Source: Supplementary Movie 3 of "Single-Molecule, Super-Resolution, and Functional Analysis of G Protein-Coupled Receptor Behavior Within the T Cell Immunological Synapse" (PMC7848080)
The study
The authors put human CD4+ T cells on supported lipid bilayers that mimic an antigen-presenting cell and use fluorescence microscopy to follow G protein-coupled receptors, mainly the chemokine receptor CXCR4, in the contact.

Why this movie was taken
It compares CXCR4 variants. Primary T cell blasts had their own CXCR4 gene disrupted with Cas9, then received HaloTag-fused CXCR4, labelled with a far-red dye (shown blue). The bilayer carries ICAM1 and anti-CD3 Fab' (activating); filming is about 10 min after activation. TIRF shows only about 100 nm next to the bilayer; spots are tracked as single particles. Six panels: top, wild type (wt), G protein coupling-deficient, DRY-motif tyrosine phosphorylation-deficient (pY); bottom, C-terminal Ser/Thr phosphorylation-deficient (pS/T), C-terminally truncated (Trunc.), C-terminal ubiquitination-deficient (Ub.). Tracking videos were taken at 50 ms per frame; the printed clock runs 00:00 to 00:07, apparently min:s. Scale bar 5 µm.

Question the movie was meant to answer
How do receptor spots move and where do they lie in the contact, and does this differ between CXCR4 variants?

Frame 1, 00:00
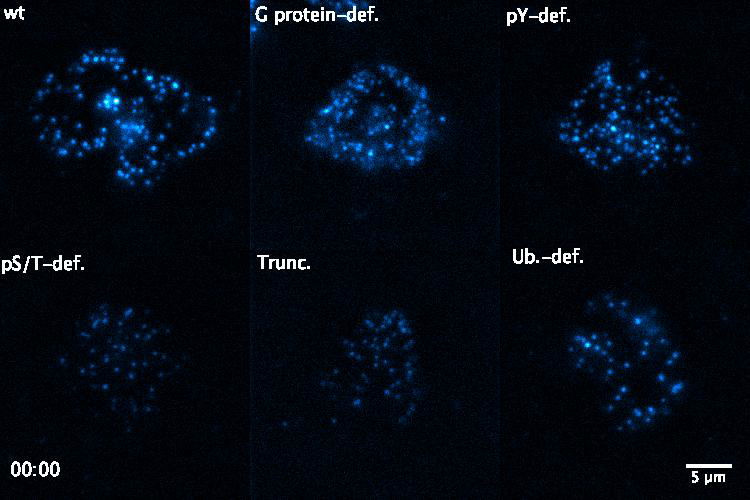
CXCR4 sits in these T cells' plasma membrane as a seven-helix receptor that, on binding CXCL12, couples to Gi proteins; GRK kinases then phosphorylate its C-terminal tail, arrestin docks, and ubiquitination of tail lysines steers it toward degradation. Here T cell blasts spread on a bilayer where anti-CD3 Fab' triggers the T cell receptor and ICAM1 binds LFA-1. In such contacts, actin flow typically builds a synapse with T cell receptors at the centre, adhesion molecules around them and an actin-rich rim. Removing one regulatory feature of CXCR4 at a time asks which of them controls where the receptor sits and how it moves.

At about 10 minutes the cells are spread, and every variant reaches the 100 nm next to the bilayer as discrete spots. Most are about 0.4 µm wide, little more than optical blur, so each is probably one labelled receptor or a few; only the brightest need be clusters or vesicles. Wild-type spots line the contact edge around sparse zones, with brighter groups inside; the lobed outline may be two touching cells. The G protein-deficient receptor also forms a rim, over a diffuse haze that could be dispersed receptor, and the ubiquitination-deficient one leaves a sparse middle. The pY-deficient, pS/T-deficient and truncated spots fill more of the interior, the last two dimmer, perhaps from lower expression. One or two cells per variant cannot establish a difference, and motion is still unseen.

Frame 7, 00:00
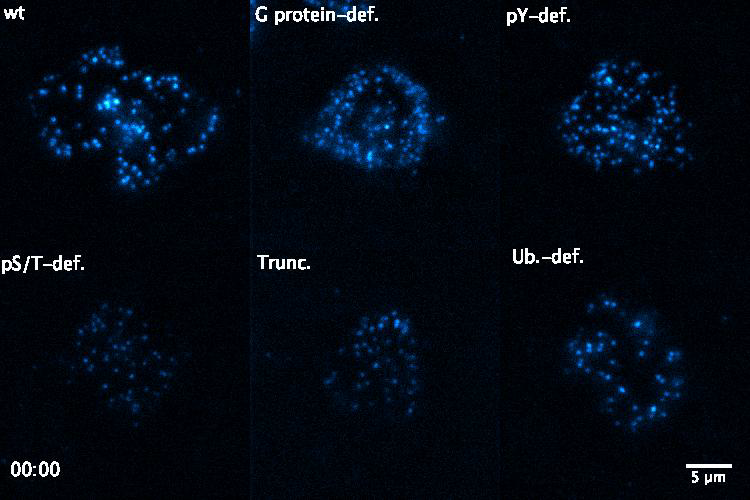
CXCR4 spots in all six contacts jitter and change neighbours within this first third of a second, while each cell keeps its overall receptor map. Most spots shift by a fraction of a micrometre. Directed actin flow in T cell synapses, typically under 0.1 µm/s [PMC5778112], would hardly show on this timescale, so thermal diffusion in the membrane probably drives most of the movement.

The persistent map suggests a slower constraint. Wild-type and ubiquitination-deficient spots still avoid the sparse zones, either because the cortex or packed adhesion molecules exclude them, or because the membrane there lies beyond TIRF reach. The bright groups inside the wild-type contact barely move, as expected of tethered receptors or docked vesicles.

The G protein-deficient receptor now shows a clearer ring around a central group as its haze thins, perhaps through bleaching or membrane lifting. Every variant is mobile, but a difference in speed cannot be judged by eye.

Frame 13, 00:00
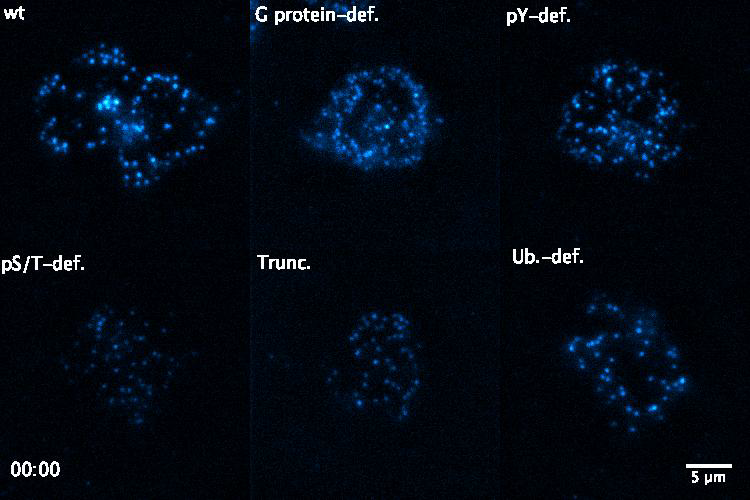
CXCR4 seems to exist in at least two states of mobility within one contact. Over this interval, about 0.3 s at 50 ms per frame, most spots in every variant wander and rearrange with their neighbours, as expected of diffusion in the membrane, while some hold still. The bright wild-type group stays in place, and so does a single bright spot near the centre of the G protein-deficient contact. Receptor arrest therefore does not strictly need G protein coupling; cortical tethering, clustering or a docked vesicle could each produce it.

The variants already differ in pace: tracked since the start, truncated and ubiquitination-deficient receptors diffuse at about 0.25 µm²/s in these cells, wild-type ones at about 0.12. Two-thirds of a second in one cell each is little evidence for a mutation effect.

The mobile spots still respect the sparse zones. Wild-type receptors outline the empty area in one lobe, and ubiquitination-deficient ones ring theirs, so the constraint outlasts many individual steps, whether it is a molecular barrier or membrane lifted beyond TIRF reach. The G protein-deficient haze changes little here, and no variant has visibly changed its distribution.

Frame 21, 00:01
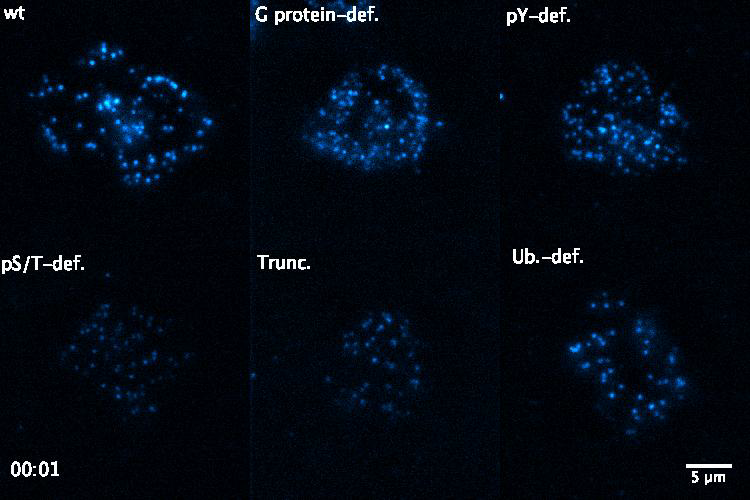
CXCR4 stays mobile in every variant over about half a second, and the immobile minority gives the clearest evidence for tethering. The bright spot near the centre of the G protein-deficient contact has not visibly moved for about a second. A receptor diffusing freely at 0.1 µm²/s, a plausible membrane rate, would typically stray about 0.6 µm in that time, so this one is probably anchored to the cortex, held in a large cluster or carried by a docked vesicle.

Mobile receptors keep skirting the same zones. Wild-type spots line up along one edge of an empty lobe, and the G protein-deficient contact keeps a dark crescent between rim and central group, suggesting that this partitioning does not require G protein coupling. The pY-deficient receptor now shows a gap near its upper edge, so its fuller interior may be patchy rather than uniform. Truncated spots look sparser in the lower contact; bleaching or departure from the TIRF layer could explain this as easily as internalization.

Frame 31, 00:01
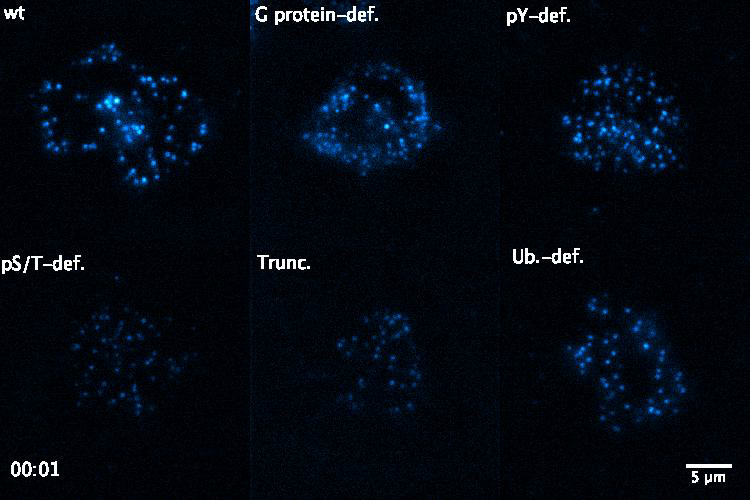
CXCR4 can enter at least some of the zones it seemed to avoid. Over about half a second, wild-type receptors that had mostly traced the edge of one lobe rearrange, and several now lie further inside it. Membrane there must therefore come within TIRF reach at least at times, which weakens permanent lifting as the explanation for that lobe. A leaky cortical or adhesion-rich barrier, or simply chance spacing among few spots, fits better. The other wild-type lobe and the middle of the ubiquitination-deficient contact stay nearly empty, so exclusion or lifting remains possible there.

The pY-deficient receptor gains a few spots in its upper part, but a sparse strip stays open below them, so its interior is still patchy. The bright G protein-deficient spot remains in place while its neighbours rearrange, which strengthens the case for anchoring. Truncated and ubiquitination-deficient receptors continue to take the longest steps, about twice the wild-type diffusion rate in these cells.

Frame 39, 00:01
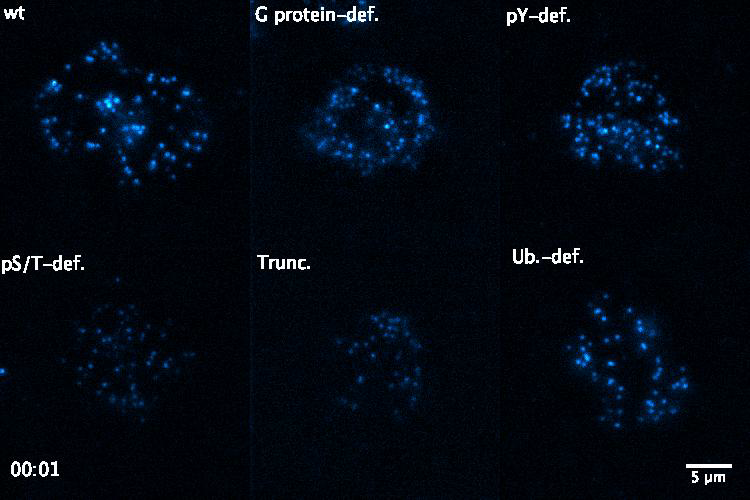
CXCR4 keeps diffusing through all six contacts over roughly half a second, without a directed shift toward centre or rim. The bright wild-type group and the bright G protein-deficient spot stay put while their neighbours rearrange, which further supports anchoring. A wild-type spot at the outer edge of the left lobe brightens at the end; two receptors passing within the resolution limit would look the same as true clustering.

The pY-deficient receptor keeps its sparse strip, now more clearly set between an upper arc and a dense lower band. This area may be weakly disfavoured yet permeable, although chance spacing could still produce it. At the pointed side of the G protein-deficient contact, discrete spots give way to haze, perhaps as membrane lifts slightly or receptors move too fast to resolve. Wild-type and ubiquitination-deficient contacts keep their main voids although the ubiquitination-deficient receptor diffuses about twice as fast, so a void does not require slow receptors.

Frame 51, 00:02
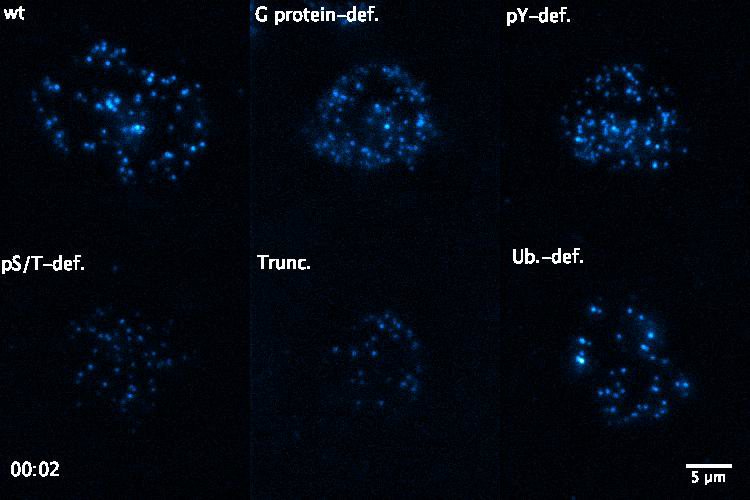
CXCR4 spots brighten and dim as receptors meet and part, so a bright spot does not by itself mean a stable cluster. Over about half a second, the bright wild-type spot at the outer edge of the left lobe gives way to dimmer neighbouring spots, favouring the brief overlap I suggested over lasting clustering. Ubiquitination-deficient receptors at the left margin now form fewer spots, one much brighter; whether they have bound each other or merely overlap depends on how long it lasts.

Anchoring looks more secure for the bright spot near the centre of the G protein-deficient contact, still in place after 2.5 seconds, when free diffusion at the rate assumed earlier would typically carry it 1 µm. Arrest is common in the wild type: over the film so far, nearly half of its half-second track pieces are almost immobile, against about one in seven for truncated and ubiquitination-deficient receptors. Their faster average therefore reflects, at least partly, fewer arrested receptors. The pY-deficient receptor keeps its dense lower band and sparser area above, so this unevenness outlasts individual movements. Truncated spots are fewer, from about 46 at the start to 29; bleaching could explain that without internalization.

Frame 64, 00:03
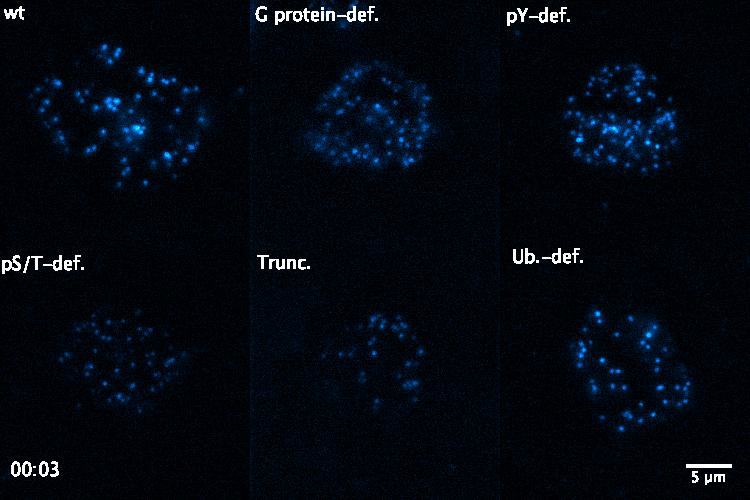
One anchored CXCR4 receptor goes dark without moving. The bright G protein-deficient spot near the centre holds its place for about 3 seconds, then loses most of its brightness within a single frame at the end. A released receptor would wander off and a departing vesicle would more often fade, so abrupt loss fits bleaching or blinking of one dye. The spot was then probably a single tethered receptor, and nothing shows that its anchoring ended.

At least one bright spot was only a temporary gathering. Over roughly half a second, the intense ubiquitination-deficient spot at the left margin resolves into several dimmer neighbours, favouring overlap or loose association over lasting aggregation. Several receptors of this variant also occupy the left part of the void, so membrane there comes within TIRF reach and permanent lifting cannot explain that whole region. The wild-type central groups persist.

The pY-deficient receptor keeps a now sharper sparse strip between upper arc and lower band, supporting a disfavoured zone over chance spacing. With one contact, this cannot be assigned to the mutation.

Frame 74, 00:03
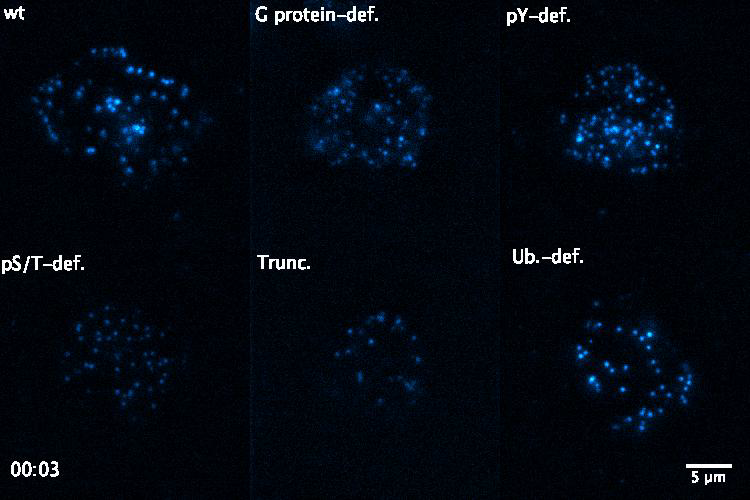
The wild-type T cell starts to peel one flank away from the bilayer. Over half a second, the right margin loses most of its CXCR4 signal, and discrete spots there give way to soft haze; the lower right dims too. Bleaching would remove spots without this local blur, so the membrane has probably risen out of the evanescent layer.

Elsewhere the receptor traces the boundary: spots form a nearly continuous string along the upper edge and the left margin. They may diffuse along a narrow strip of close membrane or be held by rim cortex; either would align them without directed transport. The two central groups stay put, still consistent with tethering or docked vesicles.

The site of the lost G protein-deficient spot stays dark. The bright spot near the centre now is another one, more than 2 µm away and occupied since the first second, so this contact has more than one anchoring site.

Ubiquitination-deficient receptors form a new bright spot at the lower left margin, another possible transient gathering, while their lower void persists. The pY-deficient sparse strip partly fills centrally, again suggesting a permeable zone.

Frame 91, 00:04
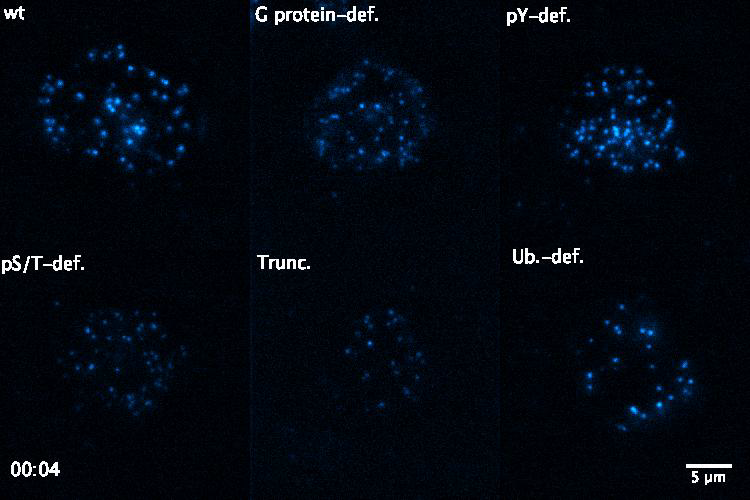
Wild-type CXCR4 leaves part of its footprint as the right flank of the cell stays lifted: almost no discrete spots remain there, only a faint haze. Spots still visible at the lower right may mark the new inner edge of close contact. The string along the left margin breaks up over about 0.85 s, while the upper edge stays traced by more widely spaced spots, so receptors are only loosely held at the boundary. The two central groups outlast this exchange, although the upper one is dimming.

Ubiquitination-deficient spots thin out from about 40 to 27, and the left part of the void empties again. Bleaching, membrane lifting or merging could each explain this; internalization cannot be inferred. The bright lower-left gathering has loosened into two separate spots at the same margin, and a close pair at the upper right stays together in a hazy patch, perhaps tethered or near a vesicle.

The second bright site near the G protein-deficient centre remains occupied. The pY-deficient sparse strip persists above its dense band. Truncated and pS/T-deficient receptors keep rearranging without a clear directed shift.

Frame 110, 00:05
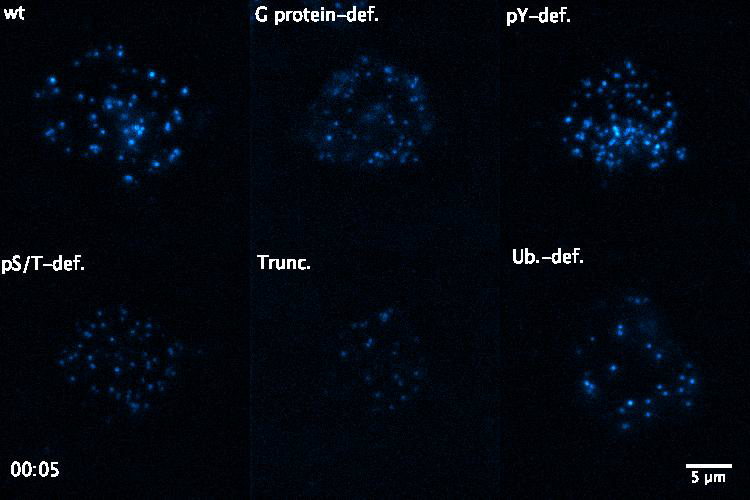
Anchoring of CXCR4 appears in more variants. Several pY-deficient spots in the dense lower band hold their places while neighbours rearrange, at least one since the start of the film, and one pS/T-deficient spot has stayed within about 0.1 µm for over five seconds. Arrest therefore does not seem to need DRY-tyrosine or C-terminal Ser/Thr phosphorylation. A cortical tether, a cluster or a docked vesicle could each hold them.

Other bright sites are less durable. The upper wild-type central group dims by more than a third while the lower one stays, so the two are probably held separately; the right flank of this cell remains lifted. The second bright G protein-deficient site stands out early, then fades into central haze; bleaching, release or slight membrane lifting would look alike.

The ubiquitination-deficient upper-right pair does not stay together, so I overstated its tethering, but the haze there persists, perhaps from a vesicle or membrane slightly farther away. Receptors of this variant are no longer clearly thinning out, and still skirt the lower void. The pS/T-deficient receptor remains spread through the interior, with no directed drift.

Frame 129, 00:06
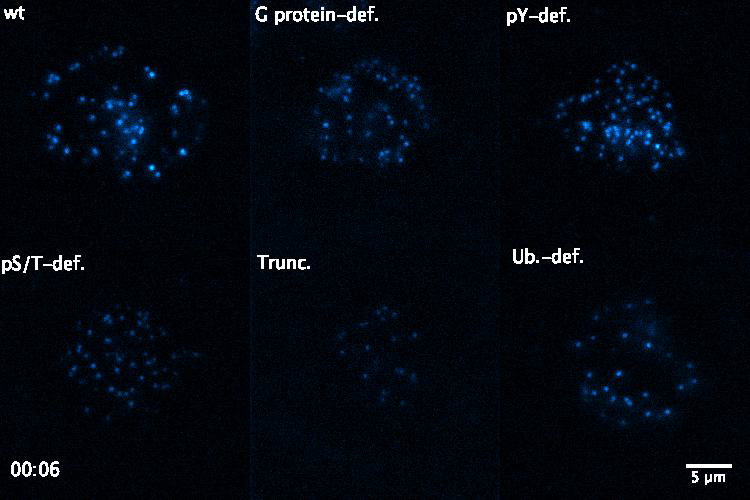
Wild-type CXCR4 looks organised as a peripheral ring around a central group, with sparse membrane between, over about a second in which individual spots exchange places. This fits one spread T cell with an annular zone that receptors enter less often, so my suggestion of two touching cells now looks less likely. Packed adhesion molecules, dense cortex or slightly raised membrane could produce it; without an LFA-1 or actin marker these cannot be told apart. The upper central group stays at about a third of its starting brightness, a lasting loss of labelled receptor, while the lower one strengthens slightly. The right flank remains largely lifted.

The G protein-deficient receptor keeps a similar ring and hazy centre, so this layout does not seem to require G protein coupling. The pY-deficient receptor fills much of its sparse strip above the dense band, so that zone is permeable. Ubiquitination-deficient receptors spread into the lower void, showing that membrane there can come within TIRF reach. Truncated spots remain few and dim, and pS/T-deficient spots remain dispersed, with no directed drift in either.

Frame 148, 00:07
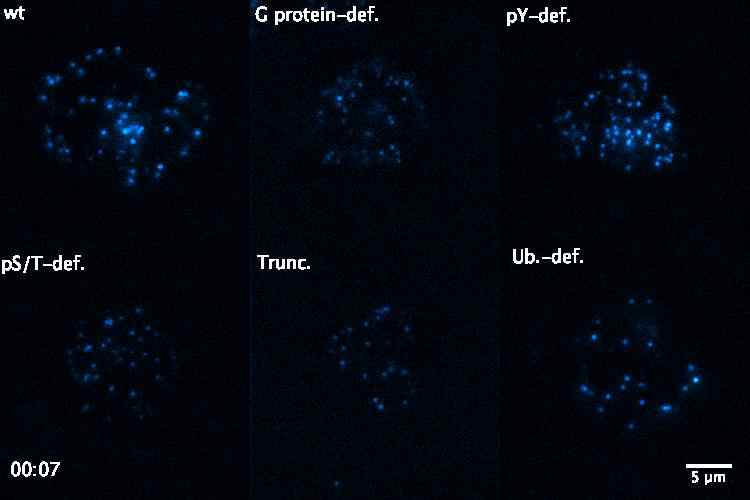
The wild-type T cell settles part of its right flank back onto the bilayer. Over almost a second, CXCR4 spots reappear along that margin after some three seconds of near absence, so the earlier loss there was reversible lifting or withdrawal, not bleaching alone. The ring, sparse annulus and lower central group all remain. That fits diffusion within a slowly changing landscape of cortex, adhesions and membrane height.

Ubiquitination-deficient receptors stay in the left and middle of their lower void, so this region is permeable and at least partly within TIRF reach. At the pointed right margin, a bright spot strengthens at a fixed site, suggesting brief trapping or accumulation. The G protein-deficient contact loses both resolved spots and haze, continuing a steady decline that bleaching explains most simply. Truncated spots number about 20, fewer than half of those at the start; most of that loss came in the first four seconds, and it has not been regained. The pY-deficient dense band persists, now more clearly separated from the spots on its left.

Every variant remains mobile without net drift. In these cells truncated and ubiquitination-deficient receptors moved fastest over the film; assigning that to the mutations requires tracks from many cells.

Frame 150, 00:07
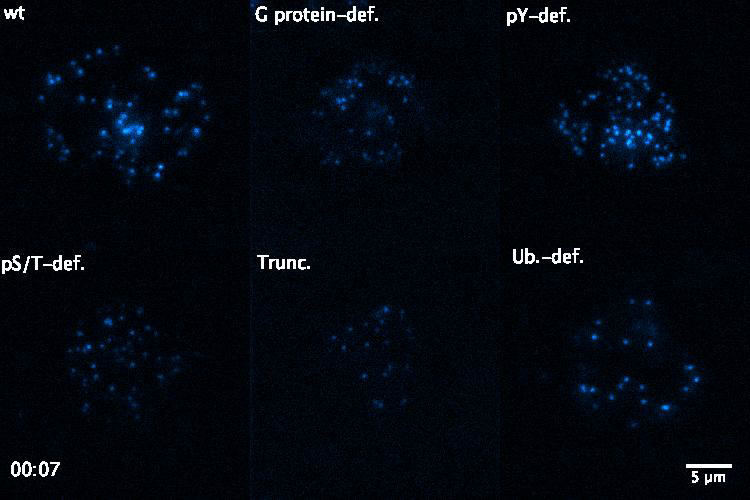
CXCR4 takes only short steps on this timescale, about 0.1 s at 50 ms per frame, so many receptors can be recognised from one moment to the next. Most wild-type and ubiquitination-deficient spots stay within a few tenths of a micrometre, as free diffusion at the 0.1 µm²/s assumed earlier (about 0.2 µm here) or slower motion would allow. This interval alone therefore cannot tell a tethered receptor from a slow one.

Pooled over the film, the typical 0.1 s step is about 0.1 µm for wild type, but 0.2 µm or slightly more for ubiquitination-deficient and truncated receptors. Weak signal is an unlikely cause for truncated spots, because equally dim pS/T-deficient spots step only about 0.12 µm.

The bright ubiquitination-deficient spot at the pointed right margin dims almost in place. It probably held more than one receptor, and one bleached, blinked or left the TIRF layer. The G protein-deficient receptor keeps its few resolved spots, mostly on the upper flanks, with no sign of recovery.

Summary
CXCR4 is a mobile membrane receptor whose position in the T cell contact probably depends on cortex, adhesions and membrane height. At 00:00, all six variants appear as discrete, nearly point-like spots, many probably single labelled receptors. Over seven seconds most wander without direction, as diffusion predicts, while each contact broadly keeps its layout and some spots stay fixed. Wild-type receptors occupy a rim and a central region; the lower central group persists to 00:07, whereas the upper one falls to about a third by 00:05. The wild-type right flank loses its spots to haze from about 00:03 and partly regains them by 00:07, probably as membrane lifts and resettles. The G protein-deficient receptor shows a rim and hazy centre, clearest early. The pY-deficient receptor concentrates in a lower band, below a sparse strip that is clearest at 00:02 to 00:03 and later partly fills. Ubiquitination-deficient receptors mostly skirt a void, but some enter it at 00:03 and from 00:06. Some bright gatherings dissolve within a second.

Signal falls to about a fifth in the G protein-deficient contact, to about 40% in the truncated and ubiquitination-deficient ones and to half in wild type, but little in the pY- and pS/T-deficient ones. Bleaching is the likeliest main cause; internalization is not shown.

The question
The movie answers this partly. Every variant reaches the contact and moves without measurable net drift. Tracking these cells gives mean diffusion of about 0.09 µm²/s for wild type, 0.11 to 0.14 for the pS/T-, pY- and G protein-deficient receptors, and 0.20 and 0.23 for the ubiquitination-deficient and truncated ones. Nearly half of wild-type track pieces are almost immobile, against 15 to 20% for those two. The gap holds for well-separated spots and is visible from the first second. Fixed spots occur in wild type, G protein-, pY- and pS/T-deficient contacts for seconds. Position also looks different: rim and centre for wild type and G protein-deficient (00:01), a lower band for pY-deficient (00:03), dispersed for pS/T-deficient (00:05), and around a void for ubiquitination-deficient (00:00, 00:05). With one or so cells per variant, neither speed nor placement can be attributed to a mutation.

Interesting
Truncated and ubiquitination-deficient receptors move about twice as fast as wild type, yet the pS/T-deficient one does not. Tail contacts other than phosphorylation sites may hold the receptor; tail truncations found in WHIM syndrome are known to weaken arrestin binding [PMC8802859]. I am confident of the difference between these cells, but not that the mutation causes it. Tracks from many cells at matched expression, with and without actin perturbation, would test it.

The bright G protein-deficient spot stayed within a few hundredths of a micrometre for three seconds, then went dark in one frame at 00:03. That fits one tethered receptor whose dye bleached, so arrest need not mean a cluster; moderately confident. Counting bleaching steps in fixed spots would show how many receptors each holds.

Sparse zones are avoided yet entered, and the wild-type flank lifts and returns, so membrane height shapes at least part of the receptor map. Leaky cortical or adhesion barriers may add to this. Interference reflection with LFA-1 and actin imaging would separate them.

Signal declines unevenly, but the authors' other wild-type movies also vary, keeping about a third of their signal in one cell and half in another. The spread therefore need not reflect the variants. Fixed-cell bleaching controls and recovery after local bleaching would test this.

